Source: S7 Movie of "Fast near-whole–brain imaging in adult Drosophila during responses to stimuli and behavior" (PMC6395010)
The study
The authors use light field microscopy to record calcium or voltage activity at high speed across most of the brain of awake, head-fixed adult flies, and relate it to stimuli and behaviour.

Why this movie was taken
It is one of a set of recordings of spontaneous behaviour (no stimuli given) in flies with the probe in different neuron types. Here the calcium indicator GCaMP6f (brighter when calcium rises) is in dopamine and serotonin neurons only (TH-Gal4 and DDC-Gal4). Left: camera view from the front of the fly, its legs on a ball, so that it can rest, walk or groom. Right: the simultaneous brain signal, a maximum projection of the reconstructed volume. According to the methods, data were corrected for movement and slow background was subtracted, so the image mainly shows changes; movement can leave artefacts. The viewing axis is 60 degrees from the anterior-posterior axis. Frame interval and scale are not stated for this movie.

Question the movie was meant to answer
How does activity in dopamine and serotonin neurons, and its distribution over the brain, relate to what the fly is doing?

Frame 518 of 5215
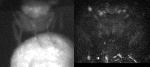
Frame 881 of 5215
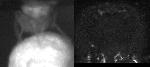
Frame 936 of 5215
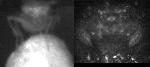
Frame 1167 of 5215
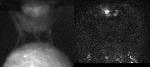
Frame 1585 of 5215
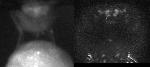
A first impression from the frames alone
One deep midline spot is locked to a one-sided upper group at rest, as if one or a few neurons fire spontaneously. Frames show the deep spot bright when the outer group or far lateral spot of its side flares (2384, 2831, 4023, 4170, 4619, 5215). The notes give resting correlations of about 0.87 and 0.78, all 35 clear flares coinciding with one or both, and a thin process in the strongest flares. It persists with no visible movement. Inference: the spot is a cell body or neurite of the neurons that form the upper arbor, so near-single-neuron events may be readable in a whole-brain projection. Alternatives are a shared input to separate cells, or a reconstruction ghost of a bright source.

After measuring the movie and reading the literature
Midline spot flickers with one-sided upper brain patches
In one fly, a tiny bright spot near the brain's midline lit up in 86 of 88 flashes of a nerve-ending patch high on the same side, and its lower edge also follows a second patch, so it probably holds more than one signal, though the cells were not traced.

What could not be shown comes first. Only a projection is available, so no cell was traced, none was identified, and the ghost simulation asked for could not be run. A test on later events, chosen by the upper patch alone, supports a short stub beside the spot (27 of 38 events, t 3.7) but not the rest of the line up to the patch (20 of 38, t 1.5). The continuous process is therefore not established.

The observation itself holds. Dopamine and serotonin neurons are few, with long sparse branches, so distant places may brighten together. Here a midline spot rose in 86 of 88 events of the left outer lower patch, against at most 45 in shifted data, and r is 0.90. The reverse is looser: of 104 spot events, 76 had a clear patch or lateral rise and 28 had neither. The link is as strong in 60 movement frames, so it is not special to rest. When other upper groups peaked while the patch was low, the spot rarely rose (1-2 of 8-12 in each of four groups), which speaks against a ghost without excluding it.

The interpretation is partly supported. The spot behaves as more than one signal. Its upper row follows only the patch; its lower rows also follow the far lateral spot, in 3 of 3 stretches and after adjusting for image shift. Component analysis separates the two in 9 of 9 runs, though the lateral part often divides further. Against this, the lateral spot alone lit the lower rows in 3 of 8 frames (5 of 14 at a looser cut, 2 of 104 in quiet frames), and one of eight control places, the patch itself, showed a similar gradient (0.40). Neighbouring neurites of different cells is the best reading; one cell with partly independent branches remains possible. Cell body or neurite, one cell or several, and the cause of the events are untested.

A right-hand pairing seen in the correlation maps is weaker than first stated: 9 of 20 arbor events carry the process.

None of three other movies shows the pattern, and only one, the dopamine-only fly, is a near comparison.

The nearest paper is the source. It reports background activity in this genotype, and shows spot-plus-arbor and thin-track components read as possible single neurons. Spontaneous firing of such dopamine neurons is known. What is left as new is this one spot, in one fly, and the second signal within it. Tracing in the raw volume would decide.

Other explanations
1. One neuron, or one identical set, holding patch, lateral spot and deep spot. For: patch and lateral spot correlate at 0.54; few lateral-only frames light the spot (3 of 8). Against: 21 patch-only frames, row split in 3 of 3 stretches, ICA 9 of 9. A cell with partly independent branches would still fit. About 0.2.
2. Reconstruction ghost of a bright upper source. For: roughly linear scaling, zero lag, lattice speckle near (98,46), no proven continuous line. Against: when other upper groups peaked while the patch was low, the spot rose in only 2 of 10 (left inner), 1 of 8 (left outer upper), 2 of 12 (right outer) and 1 of 8 (right inner), against a 36% base rate (some frames shared); row split. Not simulated. About 0.07.
3. Sub-pixel image shift making the row split. Shift s.d. is about 0.1 px, r = -0.27 with the lateral spot; the split survives adjustment. Local deformation not excluded. About 0.05 for the split.
4. Separate cells with shared input. Fits the patch-lateral correlation; cannot be excluded for patch and spot without a traced line. About 0.15.
5. Damaged or light-driven cell: would change the meaning, not the structure. Not tested.

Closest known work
Nearest: PMC6395010 (source; opened, read in passages). Same: spot-plus-arbor and thin-track components read as possible single neurons (Fig 6, S13, S26); background activity in this genotype. Left as new: this spot in S7, its 86-of-88 link to one patch, and a second signal in its lower rows.
PMC10168698 (opened): light-field components in aminergic lines matched to candidate neurons, tied to walking and turning.
PMC5919781 (opened): spontaneous calcium activity of MP1 dopamine neurons in naive flies; a serotonergic pair from the gnathal ganglia to the peduncle. No identity with this spot was tested.
PMC11525173 (opened): spontaneous spikes and bursts in PPL1 dopamine neurons by voltage imaging.

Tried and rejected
Chance (shifted nulls). Whole-frame brightness (other sites do not co-vary). Image shift as sole cause of the row split. Event counts as cause of the late brightness rise: 6-14 per 500 frames, no clear trend.
Withdrawn from my first report: (a) a continuous thin path to the patch, which failed the later-half test in its upper part; (b) the right-hand unit as firm support: the right process rose in only 9 of 20 resting right-arbor events (chance 7%) and the arbor in 19 of 42 process events (chance 12%), and the left spot was up in 9 of those 20 too (base 36%), so it is a looser pairing; (c) the right unit being 'mostly silent' and a left-right imbalance, contradicted by 42 right process events; (d) 'mirror side shows nothing': faint right-hand lines appear in the lateral-spot maps.
S6: upper pairs only, no deep midline spot.

